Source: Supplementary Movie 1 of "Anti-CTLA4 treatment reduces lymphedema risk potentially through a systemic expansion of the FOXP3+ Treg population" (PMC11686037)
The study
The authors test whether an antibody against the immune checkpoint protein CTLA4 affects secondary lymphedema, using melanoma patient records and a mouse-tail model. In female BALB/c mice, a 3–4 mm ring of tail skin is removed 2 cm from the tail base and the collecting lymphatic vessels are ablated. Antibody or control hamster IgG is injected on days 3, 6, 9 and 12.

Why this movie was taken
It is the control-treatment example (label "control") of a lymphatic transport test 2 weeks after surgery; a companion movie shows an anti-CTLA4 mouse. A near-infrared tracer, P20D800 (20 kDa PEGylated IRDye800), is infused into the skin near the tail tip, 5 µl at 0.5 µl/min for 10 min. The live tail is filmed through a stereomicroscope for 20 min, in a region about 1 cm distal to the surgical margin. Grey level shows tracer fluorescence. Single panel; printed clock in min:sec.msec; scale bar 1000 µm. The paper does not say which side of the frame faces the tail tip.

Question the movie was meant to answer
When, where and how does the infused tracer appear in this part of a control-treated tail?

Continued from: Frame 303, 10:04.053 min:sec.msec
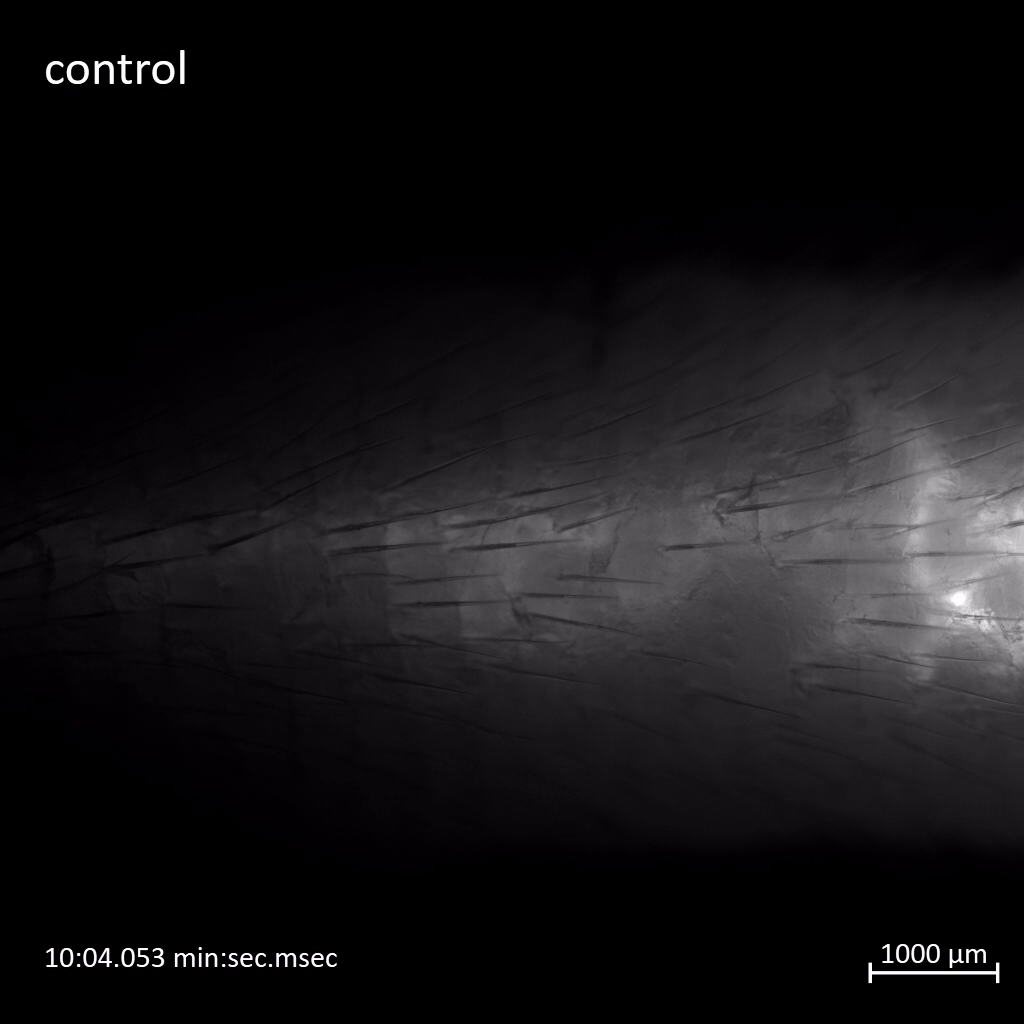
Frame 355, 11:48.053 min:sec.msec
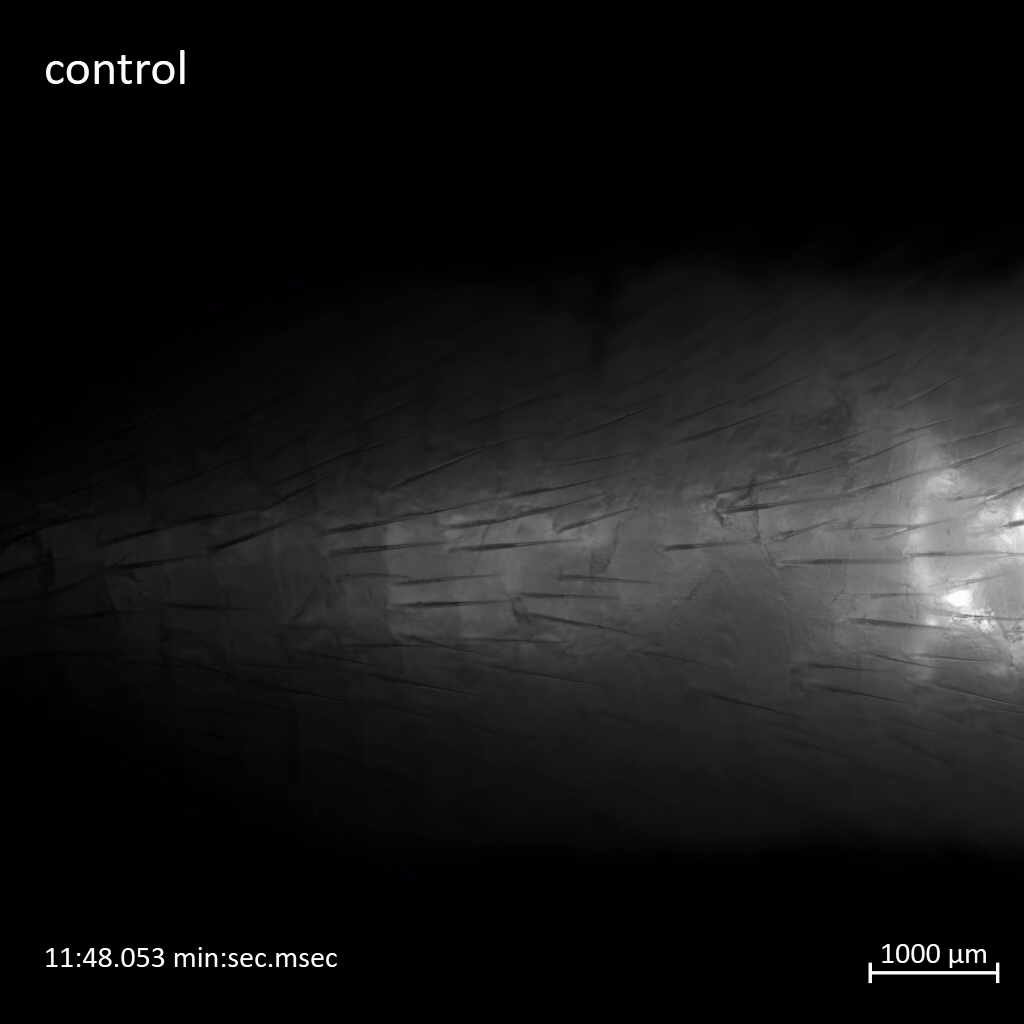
Filling of this stretch of tail stops abruptly early in this interval. The skin goes on brightening at its earlier rate until about 10:20, then levels off within roughly 15 s of that time along the whole 8 mm. If the clock started with infusion, the pump had just stopped, so the visible filling was probably driven by infusion pressure; when the pressure fell, lymph advance slackened everywhere at once. A simple shortage of incoming tracer should instead reach the injury end last.

After the break the presumed distal skin, the band and the darker patch hold their level, so delivery and loss are nearly balanced there. The focus enlarged up to the break and then stays saturated, fitting local retention in a superficial pool. The skin near the injury is the exception: a strip just to one side of the midline keeps gaining, by nearly a fifth, so a little tracer probably still creeps in that direction.

There is no clear washout or repeated surge and retreat. A plateau cannot separate steady flow through the skin from stagnation behind the gap; neither clearance nor pumping is shown.

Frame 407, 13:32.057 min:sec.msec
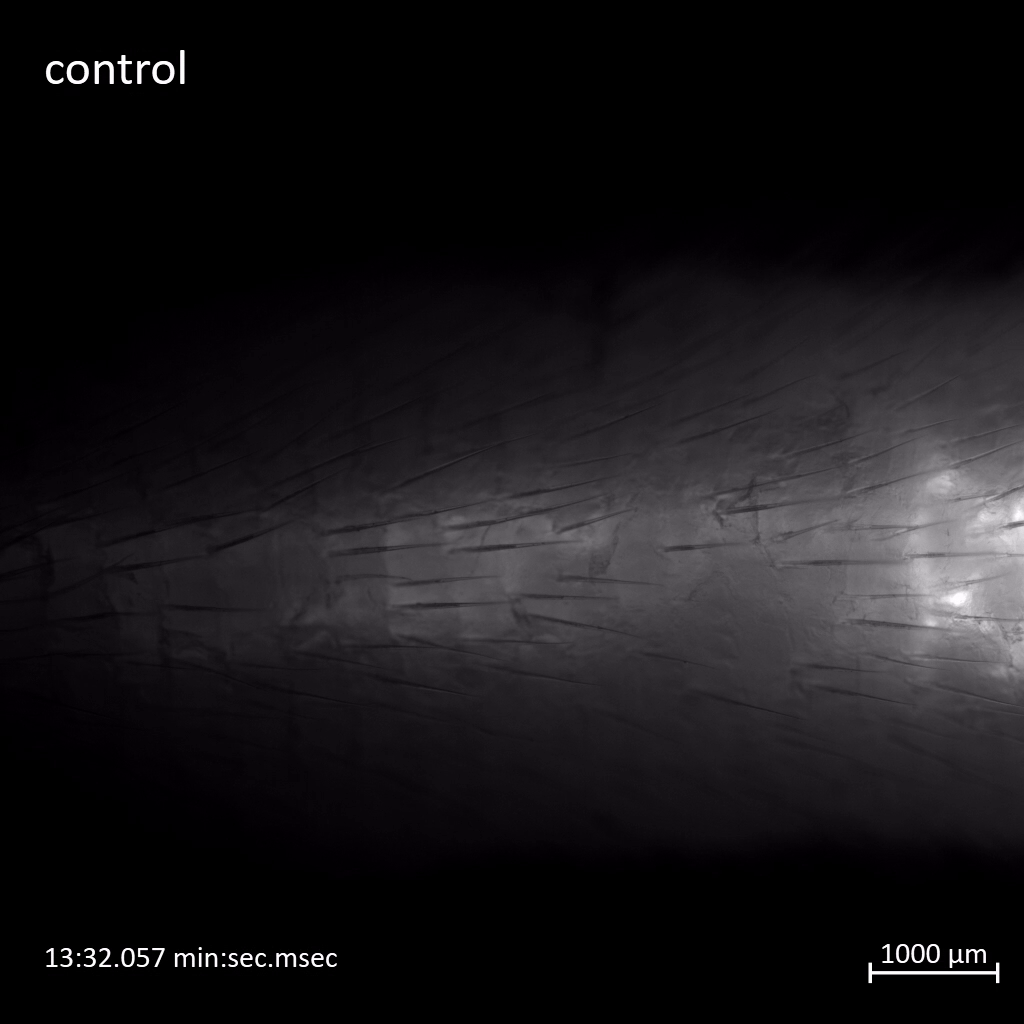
Tracer begins to shift within this stretch of tail: the presumed distal part slowly loses signal while a strip near the injury gains it. Over 104 s the focus, the band, the axial skin beside them and one distal flank dim by about 5–10%, and the saturated core of the focus shrinks. In the 2–3 mm nearest the injury, skin just to one side of the midline brightens by roughly 15–30%, as fixed patches with scale-like borders. If the clock began with infusion, the pump has been off for about 3.5 min, so lymph or interstitial fluid is probably still carrying stored tracer slowly toward the injury after the driving pressure has gone.

Bleaching of the dye could contribute to the dimming but cannot brighten the strip. A slight roll of the tail could favour one side, though the tail has barely moved. This does not establish drainage past the gap: tracer may simply be collecting in front of it.

The band and focus stay brightest and in place, so much of the tracer is still held locally, in superficial capillaries or dermis. The darker patch holds its level as its surroundings dim. The change is gradual, without repeated pulses, so pumping remains undemonstrated.

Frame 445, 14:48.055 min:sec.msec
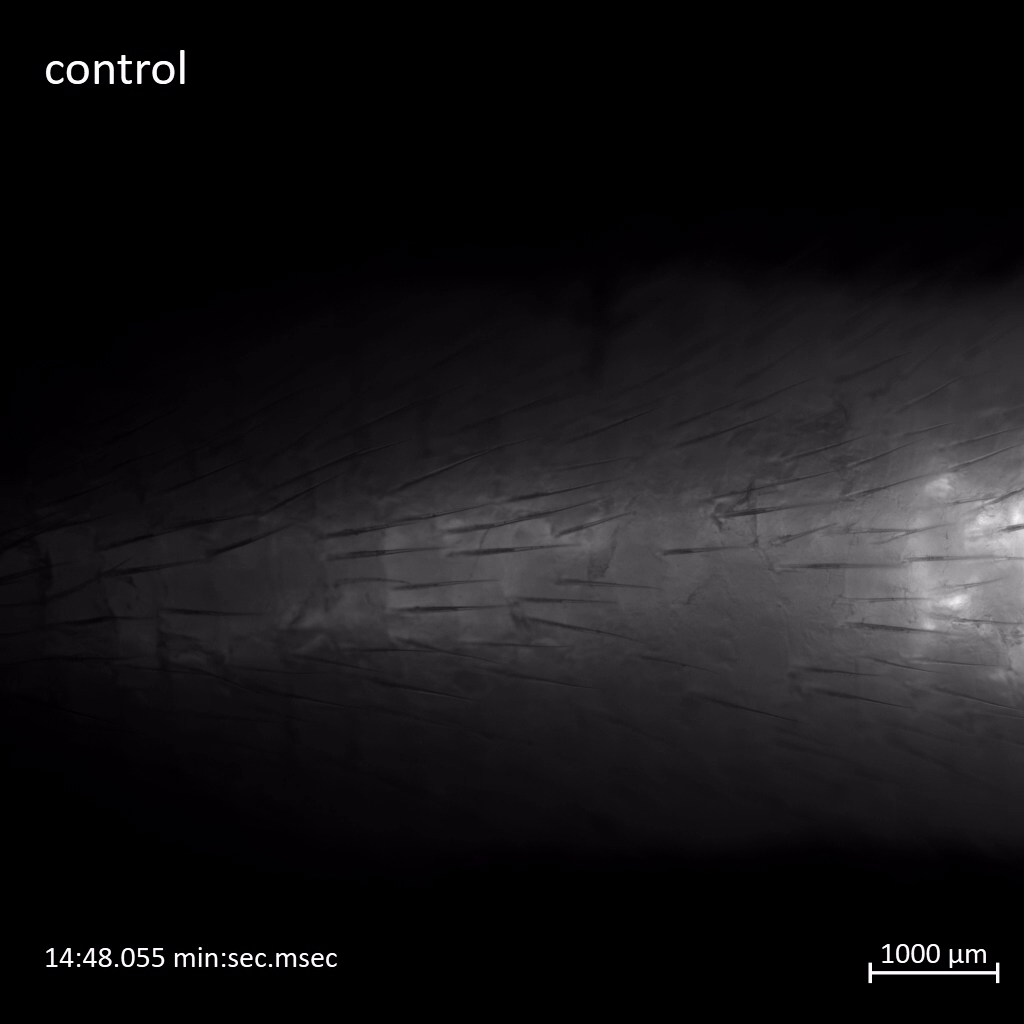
Tracer continues to leave its distal stores while a one-sided strip near the injury goes on filling. Over 76 s the focus loses about an eighth of its brightness and shrinks, the transverse band beside it softens, and the mid-tail axis fades by about 5%. Meanwhile skin beside the midline, in the 2 mm nearest the injury, gains about 15–20%, while the midline there stays level.

This opposite change rules out bleaching or dimmer illumination as the only cause. The focus also loses far more than a neighbouring bright patch at the presumed distal limit, so its tracer is probably spreading into nearby dermis or being carried off faster than the dwindling tip depot replaces it. Some may be moving toward the injury, but no packet links the fading focus to the filling strip, so the source of the new tracer is a guess.

Slow filling of scale-sized patches fits seepage through superficial capillaries or dermis on one side of the tail, a likely detour when the collectors are cut. Tracer could equally be pooling in front of the gap; passage across it is not shown. The change is gradual, without pulses, so pumping remains undemonstrated.

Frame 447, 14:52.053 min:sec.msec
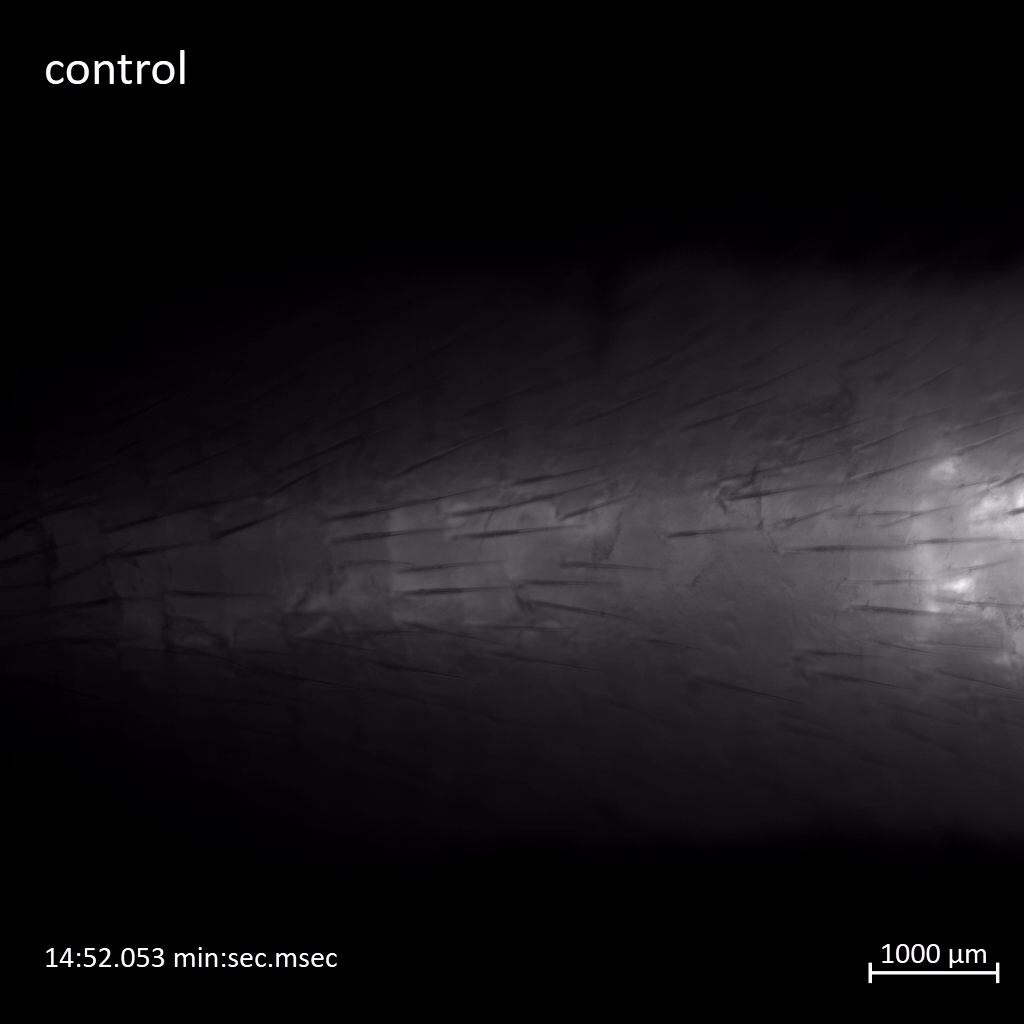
The tail itself moves in this interval, with no resolvable change in lymph transport. It is steady for the first two seconds, then shifts sideways by about 0.13 mm within the next two. Hairs, scale borders and bright tracer patches move together, so this is whole-tail displacement, not lymph moving through a vessel. A small twitch or postural change in the live mouse is likely, though movement of the stage or tail support would look the same.

The shift is a useful check: the focus, transverse band and darker patch keep their places relative to the hairs and scales. That supports tracer held in, or seen through, fixed parts of the skin rather than stationary optical glare. Tissue movement can squeeze lymphatics and push lymph passively, but no surge or redistribution accompanies it here. Any small brightness changes across the shift cannot be taken as clearance, and collector pumping remains undemonstrated.

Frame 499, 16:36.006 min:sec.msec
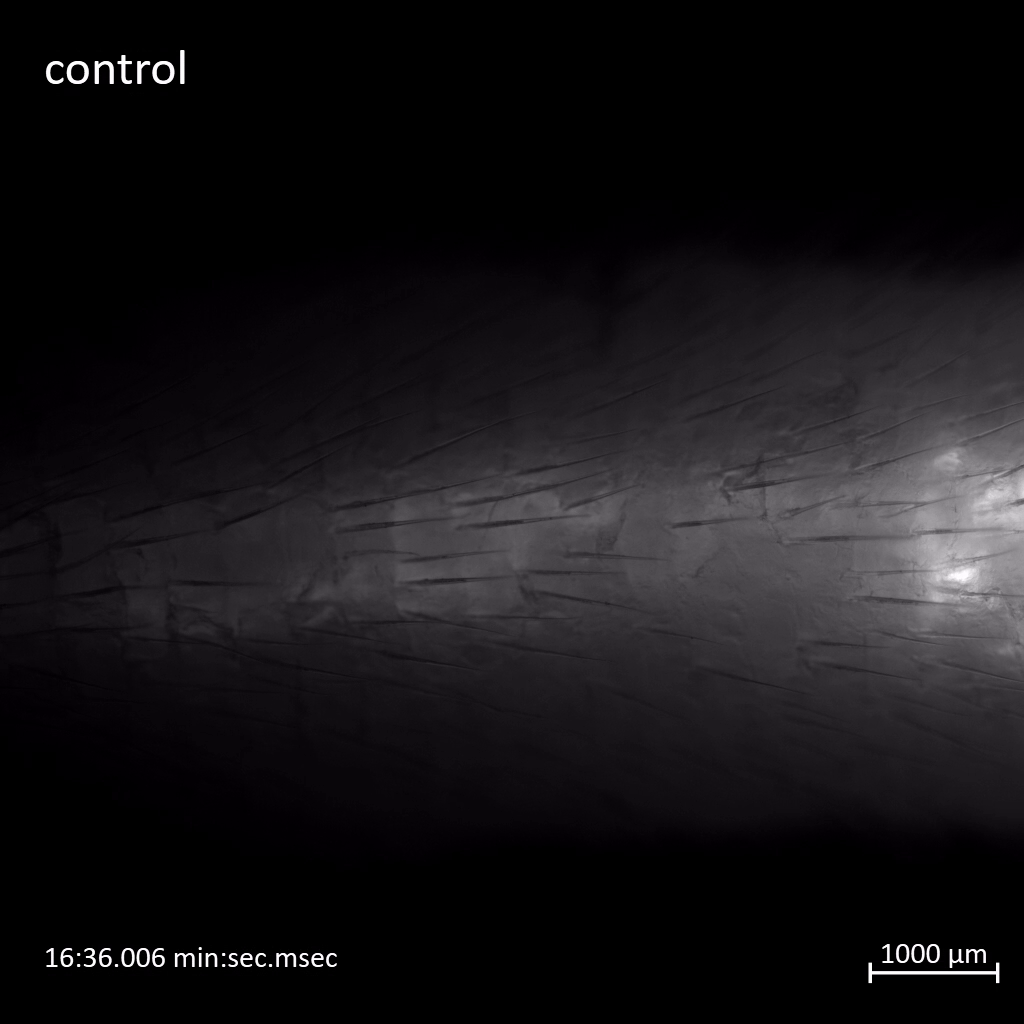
Tracer keeps building up on one side of the tail near the injury, while the rest of this stretch has nearly stopped losing signal. Over 104 s the strip beside the midline gains about 10–20%, now most strongly close to the field's injury-side limit, so the slow advance of tracer continues there. The transverse band, the neighbouring distal patch and the mid-tail axis change by only a few percent, and a small spot at one end of the band fades by about 5%.

The focus reverses its earlier fading and becomes somewhat brighter and larger. Tracer may have returned to this superficial pool, but the tail also drifts by about another 0.07 mm, mostly soon after its sudden shift, and a change in height or focus could do the same. That makes the focus a poor guide to clearance, whereas the strip has been brightening since before the tail moved.

With the pump presumably off, gain near the injury and no cleared front from the tip fit slow seepage of tracer already in the tail, fed by what remains at the depot. No pulse or discrete drainage vessel appears, and passage across the gap remains untested.

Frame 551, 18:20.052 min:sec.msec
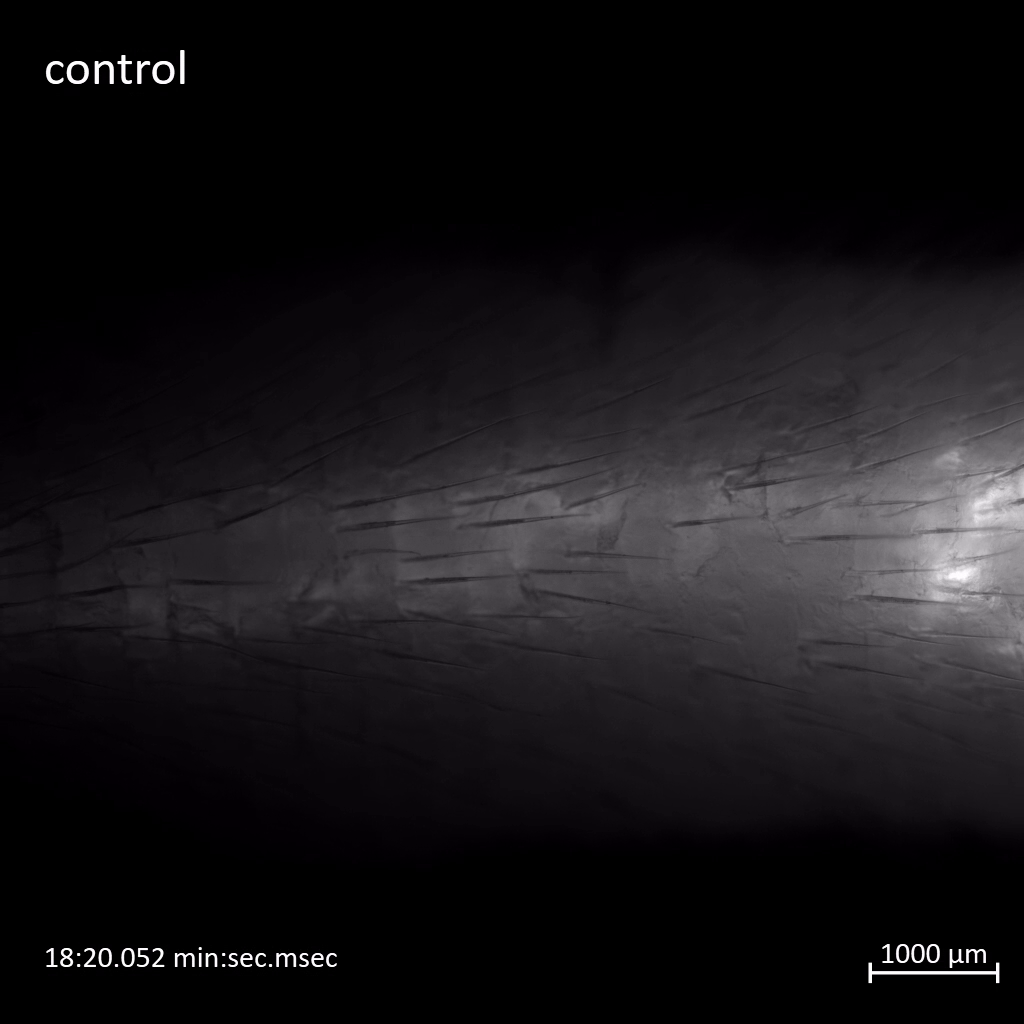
Tracer in this stretch of tail is still being redistributed slowly, although its overall level changes little. Over 104 s the skin beside the midline at the field's injury-side limit gains about 30%, the rest of that strip about 10%, and the mid-tail axis and the darker patch also recover by 5–10%. The transverse band and the flanks are nearly steady, and the small spot at one end of the band fades by about 6%. If the clock began with infusion, the pump has been off for about 8 min, so the residual tip depot or distal tissue is probably still feeding tracer toward the injury.

The tail has almost stopped drifting, so movement is a weaker explanation for the injury-side gain than before. Continued gain without loss elsewhere argues against rapid bleaching.

At the presumed distal limit, a patch beside the focus looks somewhat brighter and sharper late on, while the focus itself varies without a lasting trend. Tracer may be shifting between neighbouring superficial pools, but a small change in tail height or focus would do the same. No packet travels from these pools, so neither pumping nor clearance past the gap is shown.

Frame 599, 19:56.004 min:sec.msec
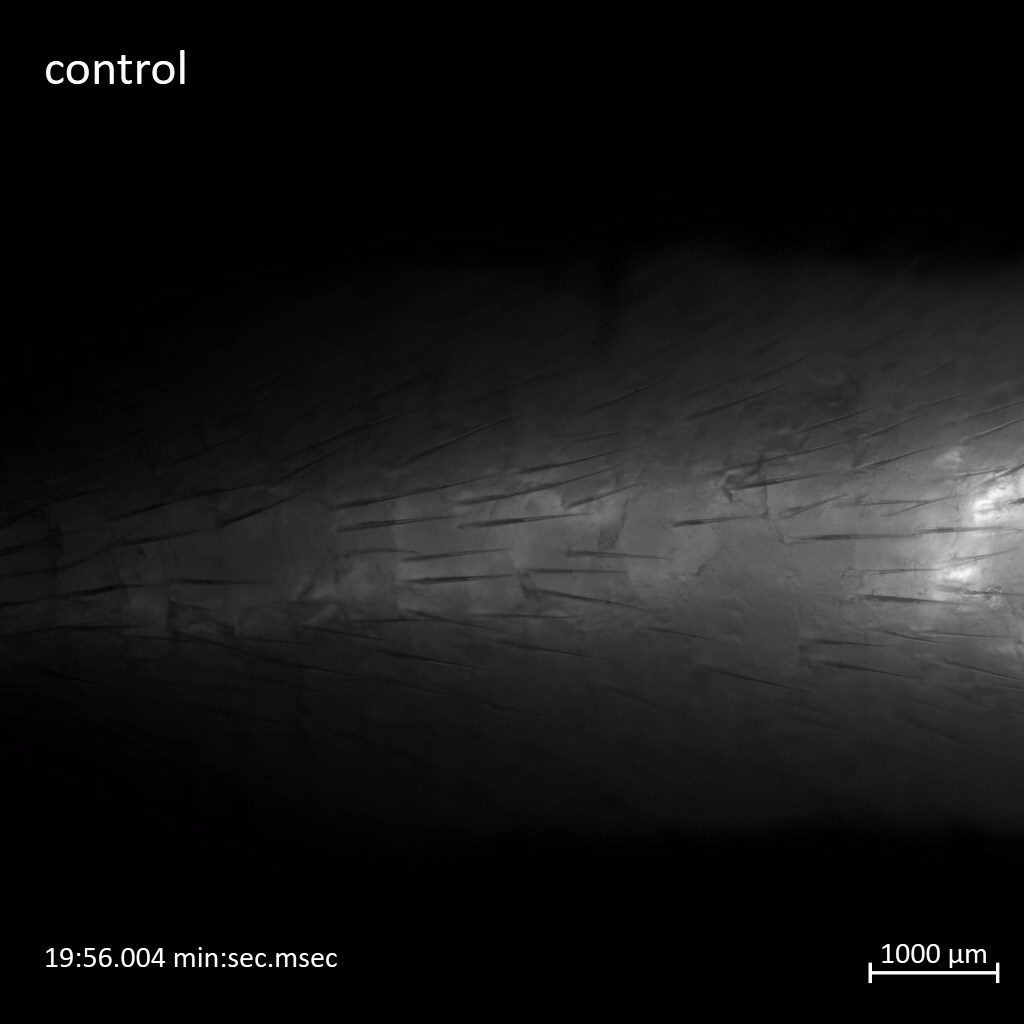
Tracer stops building up near the injury as the 20 min test ends. Over 96 s the one-sided strip there levels off or slips slightly, while the mid-tail axis and the darker patch gain another 5–10%, the flanks and band hold steady, and no cleared front enters from the presumed tip side. If the clock began with infusion, the pump has been off for about 10 min, so either the tip depot still replaces what leaves, or lymph here moves little and the dermis and superficial capillaries hold their tracer.

The focus fluctuates without a lasting trend, while the neighbouring patch gains about 5%. These differences are small enough for changes in tail height or focus to explain, so shifting of tracer between the pools remains a guess. No packet travels from them toward the injury.

In this control tail, tracer therefore arrived as a broad, diffuse signal just before 6 min, spanned the field by about 8:40, stopped filling abruptly at about 10:20, and then largely remained, with modest distal loss and slow one-sided gain near the injury. Collector pumping and drainage past the gap remain undemonstrated.

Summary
Dermal lymphatic capillaries take up interstitial fluid and large tracers, then normally pass lymph to contractile collectors that move it toward the tail base. Surgery interrupted both routes downstream of this region. P20D800 was undetectable until about 5:54, then entered as a faint tongue from the presumed tip side. Its visible edge advanced at about 60 µm/s until 7:08, then about 40 µm/s, and spanned the roughly 8 mm field by about 8:40. This is too fast for diffusion, so fluid flow probably carried tracer, although rising signal exaggerates edge speed. Skin brightened along the axis and flanks, strongest at the entry side in a focus and a transverse band. At about 10:20 filling stopped almost simultaneously along the whole field, probably because the 10 min infusion had ended and its driving pressure fell. The distal skin then dimmed by roughly 5–20% until about 15:00, while a one-sided strip near the injury about doubled in brightness by 18:20 and then levelled off. Tracer mostly remained, with no visible pumping or cleared front.

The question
The movie answers this partly. When is clear: tracer becomes visible at about 5:54, spans the field by 8:40, stops building up at about 10:20 and persists at 19:56. Where is fairly clear: it enters from one side, leads along the axis, spreads toward the flanks, stays brightest near entry, and later gathers beside the midline near the injury (13:32, 18:20). How is only partly answered: the advance and the abrupt, synchronous stop suggest pressure-driven flow, and the diffuse, patchy signal fits superficial capillaries or dermis, but deep vessels blurred by skin remain possible. The authors describe delayed collector transport followed by limited capillary filling; the late arrival and the absence of a resolved mesh agree with that, but no collector, pulse or passage across the gap appears here. In the companion anti-CTLA4 movie tracer appears at about 2:45 and outlines a honeycomb around the scales. That is one animal each, so an antibody effect needs several.

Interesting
First, after filling stopped, scale-bordered patches beside the midline near the injury kept brightening (10:04–18:20) while distal skin dimmed. Tracer was probably still seeping toward the gap on one side, or pooling before it; confidence is moderate for the change, low for the route, because slight tail roll could contribute. Imaging across the gap with podoplanin or LYVE-1 staining would show whether vessels lead there.

Second, a transverse band appeared by 9:00–10:04 beside a focus that dimmed by 14:48, then brightened again by 16:36 after the tail moved. The band may be circumferential capillaries along a scale row; confidence is moderate for an anatomical origin, low for vessel identity, and the focus may partly report tail position. Registering the movie to whole-mount lymphatic staining would test this.

Third, a patch about 1 mm across stayed at about 0.7 of its neighbours' brightness from 8:24 to 11:48, rising in step with them, then held its level while they dimmed. Overlying tissue masking tracer is more likely than late filling; confidence is low. Depth-resolved imaging, a reflectance image and later histology of that patch would separate these.

